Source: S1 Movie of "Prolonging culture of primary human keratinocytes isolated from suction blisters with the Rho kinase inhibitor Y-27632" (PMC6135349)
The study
The authors raise blisters on the forearm of healthy volunteers by negative pressure, remove the blister roofs, dissociate them with trypsin into single epidermal cells, and test how Y-27632, an inhibitor of Rho-associated kinases (ROCK), affects these keratinocytes in culture.

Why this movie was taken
It follows freshly isolated cells from one donor, seeded 1.5 hours after isolation in co-culture with irradiated mouse 3T3-J2 feeder fibroblasts, so both cell types may be in view. Left panel (-Y27632): no inhibitor. Right panel (+Y27632): with inhibitor (10 µM in the culture method). Transmitted light (bright field/DIC), monochrome, 10X, no fluorescent marker. Cells were kept at 37°C and 5% CO2 and imaged every 10 min for 43 hours. No clock or scale bar is visible in the frames supplied; the file has more frames than that interval would give, so file frames may not match acquired frames one to one.

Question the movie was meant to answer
Does Y-27632 change how newly isolated keratinocytes behave and arrange themselves in early culture, and if so how and when?

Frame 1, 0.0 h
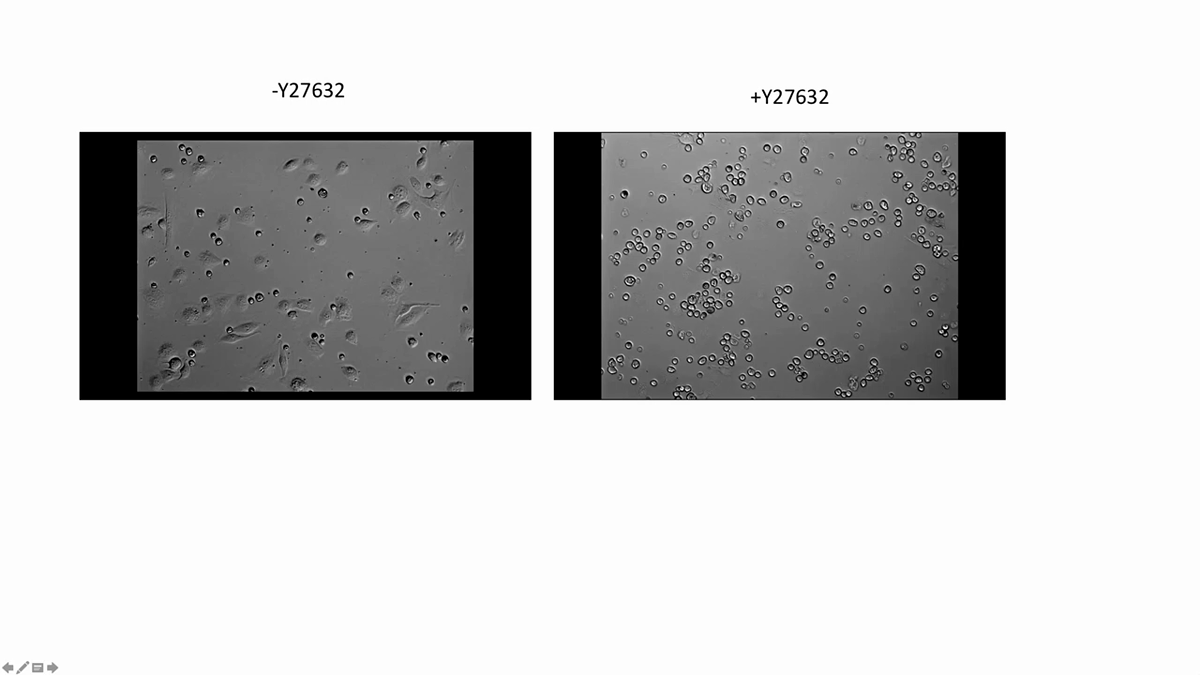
Human epidermal cells, stripped of their neighbours and basement membrane, now have to rebuild both kinds of attachment on a dish. In skin, basal keratinocytes grip the matrix through integrins and each other through cadherins and desmosomes; blister-roof separation and trypsin break those links. The 3T3-J2 fibroblasts are irradiated to stop them multiplying, although arrest of such feeders is not always complete (PMC4370869), and they are known to supply matrix and growth factors. ROCK drives actomyosin contraction, chiefly by raising myosin light chain phosphorylation, so blocking it should lower cortical tension, which could ease spreading, alter migration and junction formation, and limit detachment-linked death. The movie tests which of these matter early on.

At the start, most keratinocytes appear unspread. Without inhibitor, small, round, refractile cells, probably keratinocytes, sit singly or in small groups among flattened, polygonal or spindle-shaped cells, most likely feeders that had already adhered. With inhibitor, nearly all cells are round, several times more numerous and loosely clustered, with few obviously spread feeders. These clusters may simply reflect settling or incomplete dissociation, as nothing yet shows they are joined by junctions. The two cultures therefore differ in density and visible feeder state from the outset, so these differences cannot be credited to ROCK inhibition; each culture's later change is the more informative comparison.

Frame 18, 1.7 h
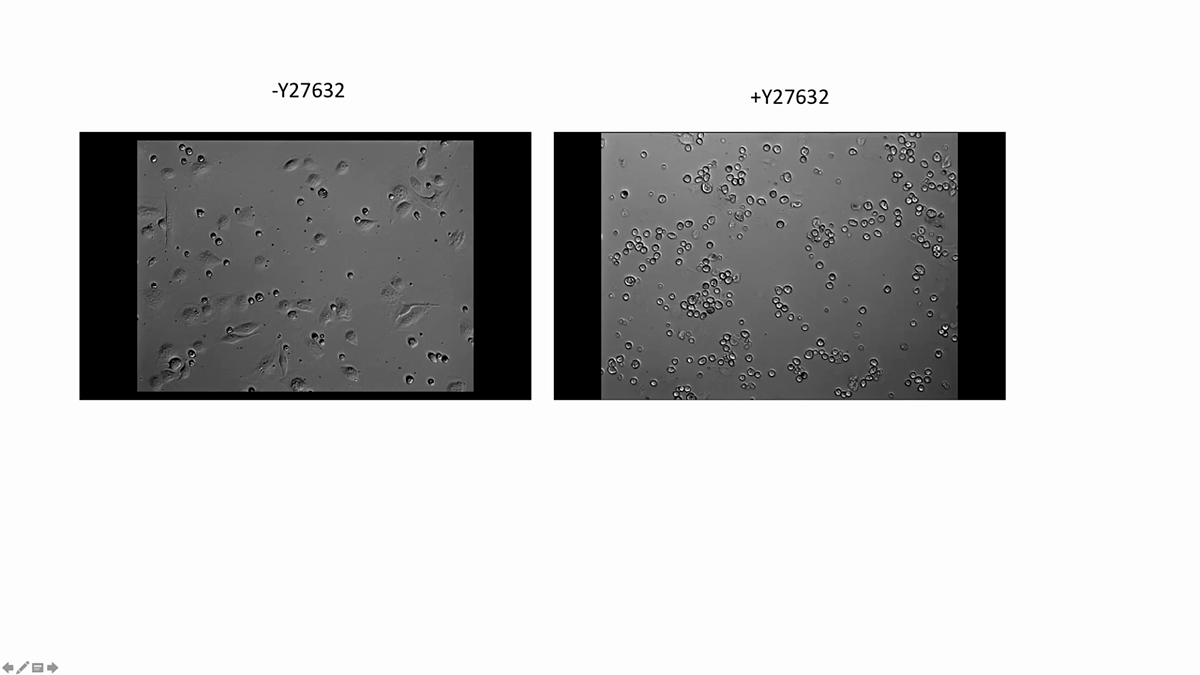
Neither culture visibly changed: the round cells keep their positions, outlines and neighbours with or without inhibitor, and even the spread feeders without inhibitor have not shifted an edge. Living fibroblasts at 37°C usually ruffle and creep within an hour or two, and loosely settled cells tend to jostle, so such complete stillness in both cultures more likely means that the file is holding its opening image than that biology has paused for 1.7 h. It therefore should not be read as a lag in attachment, or as evidence that ROCK inhibition has no early effect.

One refinement to the starting picture: with inhibitor, several clusters of round cells lie beside or over faint, flattened, granular cells, possibly feeders, so feeders may be less scarce there than they first seemed. Keratinocytes could be settling preferentially on or next to them, but a static view cannot separate that from chance.

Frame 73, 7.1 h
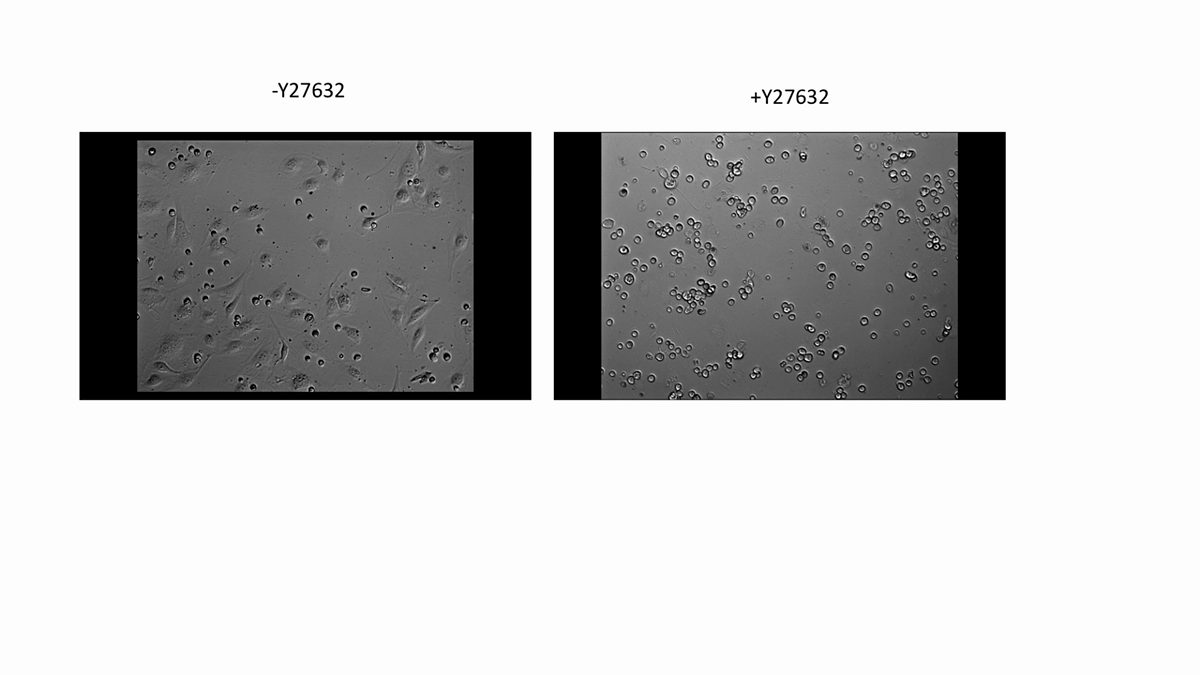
The feeder fibroblasts are now actively crawling and reshaping, while most keratinocytes, with or without inhibitor, have yet to spread. Without inhibitor, several flattened cells become more elongated and send out thin processes. One broad cell draws in to a narrower form, and a long spindle cell on the opposite side shortens, as expected when actin-driven protrusion alternates with actomyosin retraction. Most small round cells there remain refractile, and some small groups barely move, so integrin-based spreading is probably still weak; some may be non-viable or already differentiated.

With inhibitor, the round cells have regrouped: some loose patches have become tighter knots, pairs or short chains, while other cells remain single. Lower cortical tension could help chance contacts persist, but cells could also be carried by faint feeders beneath, and junctions cannot be seen. Higher density alone would favour such encounters, so a ROCK-specific effect is not yet established. This renewed movement supports the held-image explanation for the earlier stillness.

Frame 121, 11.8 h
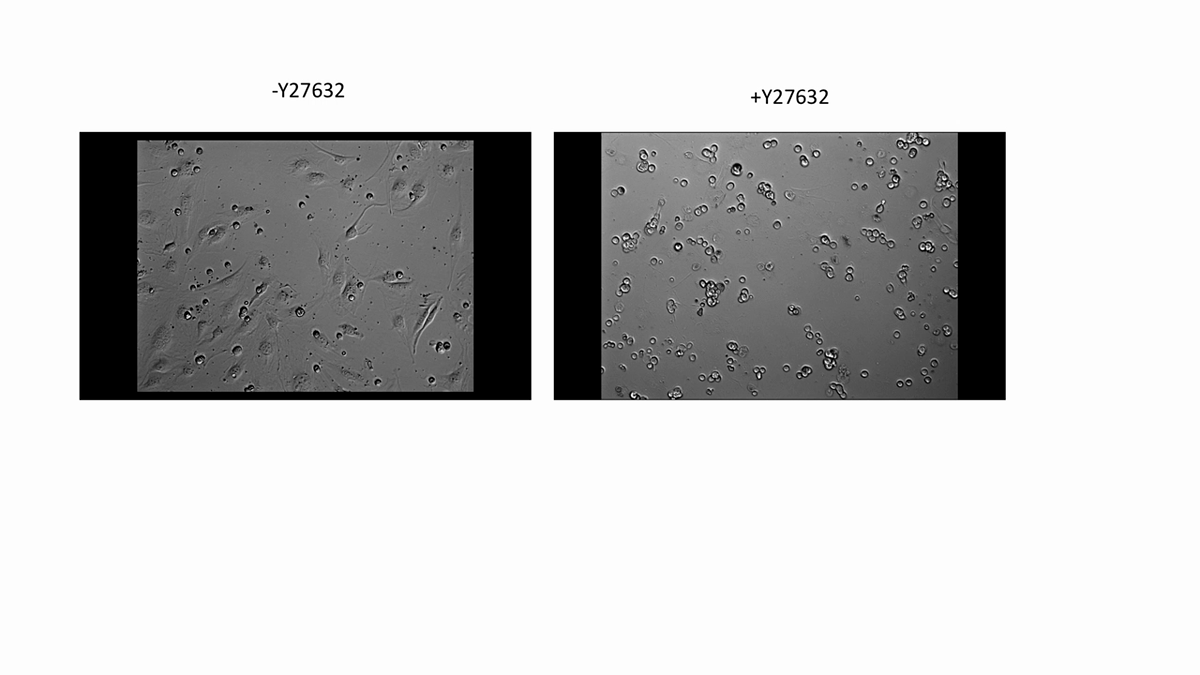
With inhibitor, the keratinocytes keep gathering into fewer, tighter groups. The large loose patch left of centre compacts into a dense knot, another knot forms near the lower edge, and some cells line up in short chains, leaving wider bare areas between groups. The change is gradual, which fits repeated small encounters that persist. Calcium-dependent cadherin contacts, recovering after trypsin, probably hold the cells together, while traction from faint feeders beneath may help bring them together. Some cells could also be stacked or lost, so fewer visible cells need not mean death. The cells remain round, so any drop in cortical tension has not yet produced obvious spreading.

Without inhibitor, small round cells stay mostly scattered and refractile, although feeders move among them. One fibroblast draws out a long, thin tail as its body moves away, suggesting its rear adhesion releases slowly; neighbouring spindle cells lengthen in parallel. Clustering now differs more clearly between the cultures, but starting density still confounds the comparison.

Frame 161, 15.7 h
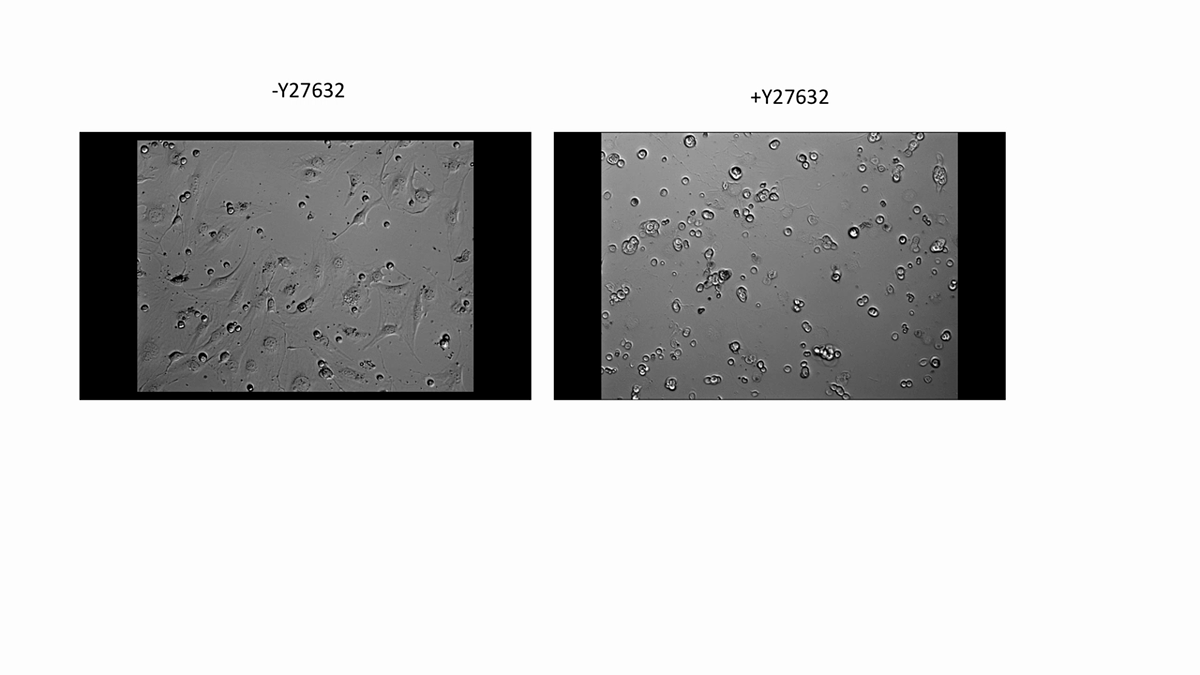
With inhibitor, the keratinocytes shift from collecting into groups to remodelling them. The short chain right of centre splits near 12.5 h; its larger part lines up with tapered ends, then rounds into one tight ball by 15.7 h. Neighbours in an oval group near the upper right edge and in another at the left come to share a smoother outline. Widening cell–cell contacts, probably cadherin-based, would do this, though overlap could look similar. Spreading may also begin: thin, clear, rounded skirts fan out around the lower knot near 14.8 h, as expected if lower contractility lets lamellae advance, although large blebs cannot be excluded. Remodelling is not one-way: the left-of-centre knot becomes irregular, and the lower knot, smooth and compact at 13.8 h, stretches sideways. Many cells stay single and round.

Without inhibitor, round keratinocytes remain mostly separate and refractile while feeders keep reshaping. The long-tailed fibroblast extends a process opposite its tail, then its body shifts slightly back toward the tail, so the tail was not simply a failing rear attachment. A granular cell at the left rounds and shrinks, possibly a dying feeder.

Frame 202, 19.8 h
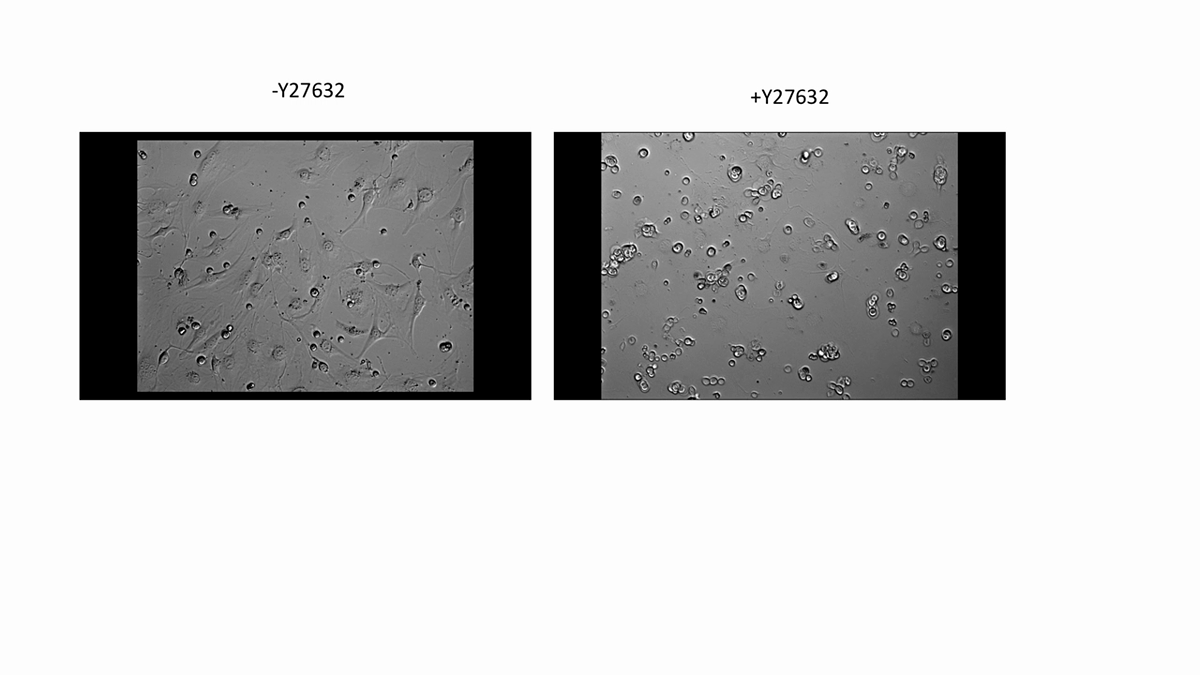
With inhibitor, keratinocyte groups now grow by joining one another, while only their thin margins appear to flatten. At the left edge, neighbouring small groups and singles gather into one larger cluster, and compact trios and foursomes stand out toward the lower right. Repeated contacts that hold would produce this, probably through cadherins, although feeder traction or denser seeding could contribute. One trio lies inside a single clear rim by 19.8 h, which looks like a shared early lamella around bodies that stay raised. Individual spheres remain distinct in the left cluster, weakening my earlier inference of widening contacts there; the upper-right oval group keeps its smooth outline. The left-of-centre knot stays irregular, so not every aggregate compacts.

Without inhibitor, feeder traction dominates. Near the right, one fibroblast draws into a compact body, then extends thin processes again, as expected when contractility remains intact; a lower neighbour becomes star-shaped. Small refractile cells stay mostly single or paired despite this traffic, so passing feeders alone do not gather them here. The granular cell I called possibly dying persists and changes shape, so its rounding was not clear evidence of death.

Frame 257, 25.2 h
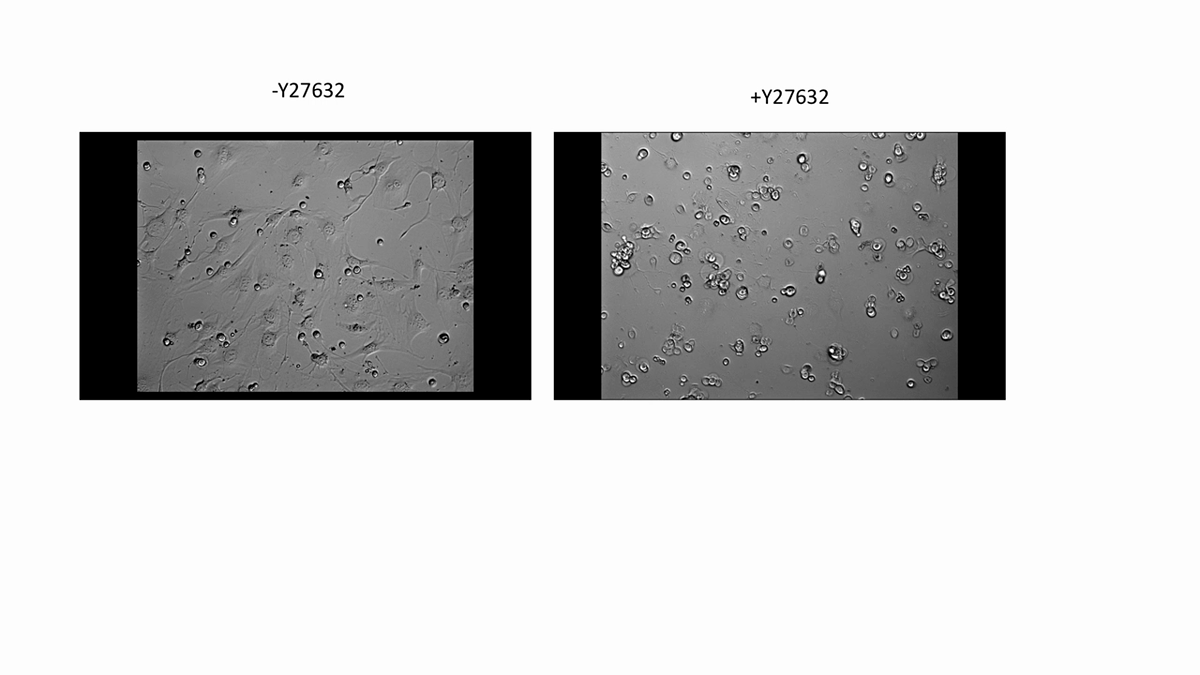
With inhibitor, keratinocyte groups are now compacting as well as merging, and some cells begin to spread. The left-edge cluster pulls together from an elongated row into a dense, many-celled mass, the left-of-centre knot tightens again, and the lower sideways-stretched knot rounds into a compact body early in the interval and stays that way. Cells that enlarge their shared contacts can round up a group like this, probably through cadherins, and some residual contractility or feeder traction may help. A single cell right of centre now has a broad, clear ring around its raised body, and wide clear skirts surround cells beside the left-of-centre knot. Such rings fit a lamella spreading evenly in all directions, as reduced contractility would favour. Individual spheres are still visible in the left mass, so the cells are not yet a flat epithelial sheet. The upper-right oval group looks more ragged and puts out a clear rounded lobe, so its smooth outline was not lasting evidence of sealed junctions.

Without inhibitor, round cells remain mostly single or in small groups while feeders migrate, and I see no comparable rings. In the upper right, two fibroblasts draw out long, thin tails, one strongly curved, and the star-shaped cell loses its form. Slow rear release can resemble ROCK inhibition, but here it occurs without drug.

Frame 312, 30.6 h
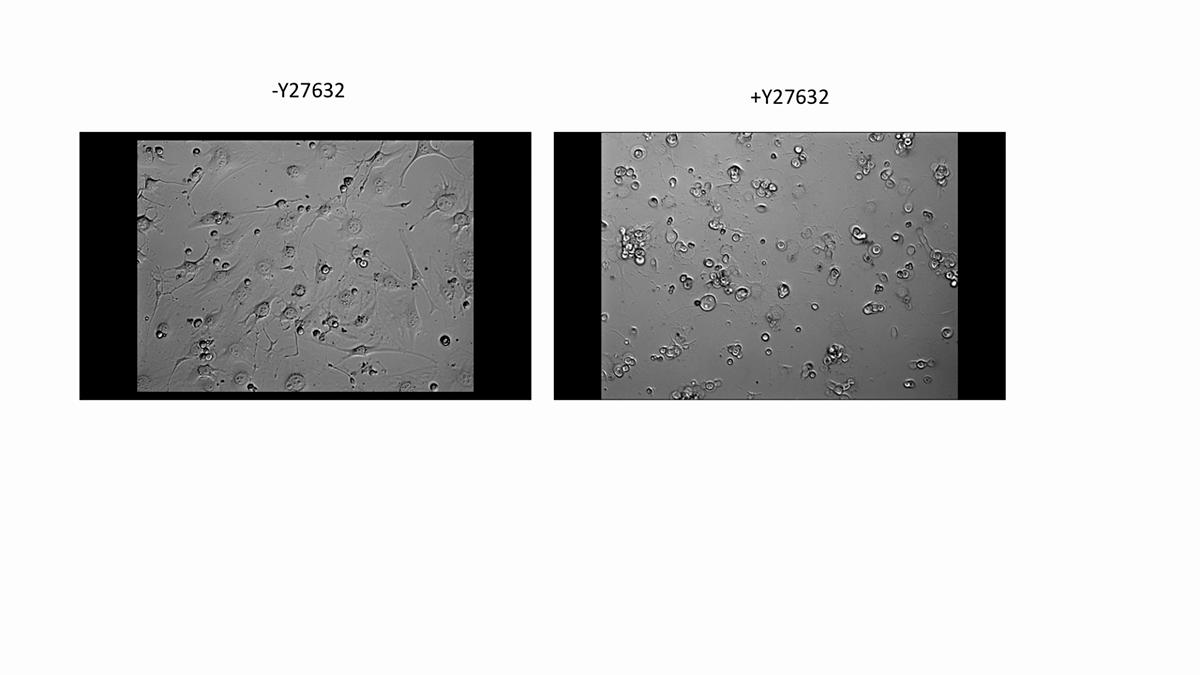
With inhibitor, the keratinocyte groups stay dynamic but intact. The left-edge mass opens into a somewhat larger, looser group of distinct spheres, while a row of cells in the upper middle rounds up into a rosette and cells collect along the right edge. The lower compact body stays compact, gains a small pair of cells, and has a clear skirt on one side. The ringed single cell keeps its ring, so that spreading edge has lasted about 5 h and is unlikely to be a passing bleb. The adhesions, probably cadherin-based, therefore seem strong enough to hold cells together for hours but not to lock them in place. Near the left-of-centre knot, a flat, feeder-like cell rounds up at about 28.5 h and stays round with its thin processes still attached. Its internal nucleus-like profiles remain visible, so this is not clear evidence of mitosis.

Without inhibitor, round cells also gather, correcting my view that feeder traffic cannot group them. Several in the lower middle collect around a contracted feeder by about 28 h, then partly separate as it spreads, while a lower-left group pulls into a short column. Feeder traction is the likely cause. Meanwhile the curved fibroblast tail is drawn in, and a compact fibroblast near the right edge spreads and sends out processes. Both cultures make contacts, so the difference may lie in how many persist, with seeding density still unresolved.

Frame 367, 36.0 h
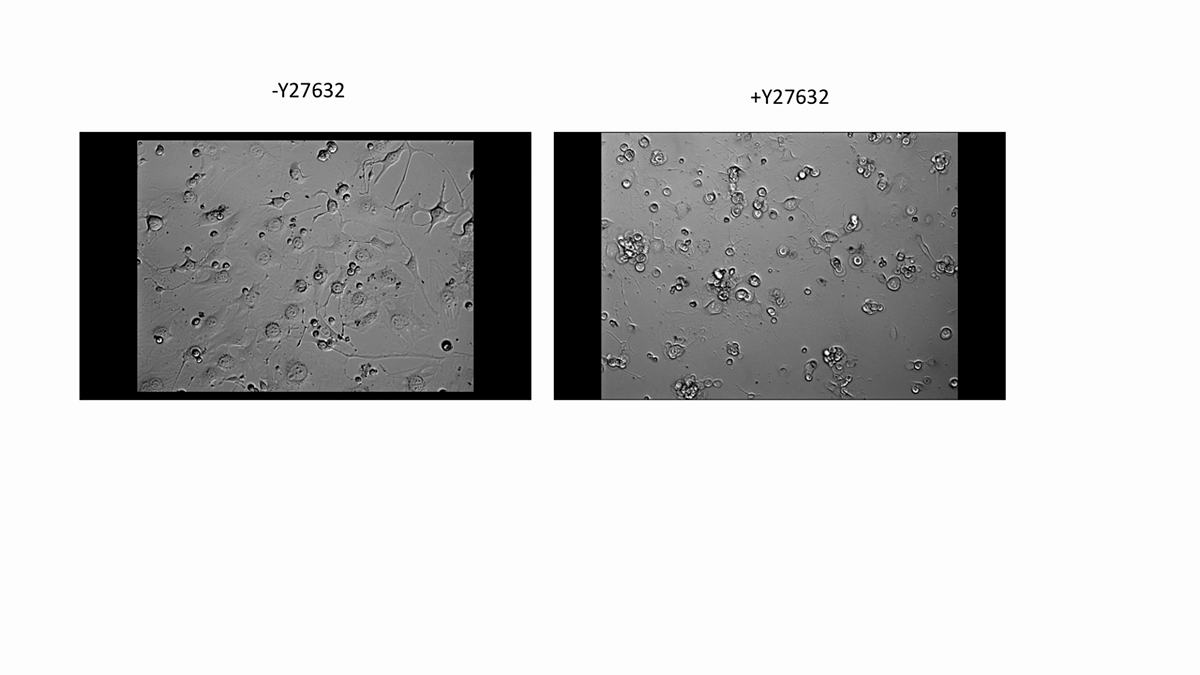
Without inhibitor, some spread cells divide, which growth-arrested feeders should not do. In the upper middle right, a flat cell rounds up at about 33.0 h, cleaves by 33.6 h, and its daughters respread while joined by a thin bridge. Near the lower left, a second flat cell rounds, blebs and splits at almost the same time, while a neighbour rounds and blebs without a clear outcome. The dividing cells are large, with fibroblast-like daughters, so they are probably feeders that escaped full arrest, as reported for other growth-arrested feeders (PMC4370869); spread keratinocytes cannot be excluded. The lower-left column shrinks to about a pair, and round cells near the lower middle crowd around a feeder near 35 h, then loosen.

With inhibitor, the keratinocyte groups persist and become rounder. The left-edge mass forms a rosette by about 34 h but does not become more compact, and the lower body remains a compact group. The left-of-centre knot stretches into a band near 33 h, then gathers again, so its contacts, probably cadherin-based, seem to yield without breaking. Cells in the upper middle collect into a short column. Clear rims now edge many groups and singles, while most bodies stay raised. The large rounded cell near the knot respreads from about 35 h as one cell with two nucleus-like profiles; no cleavage is seen.

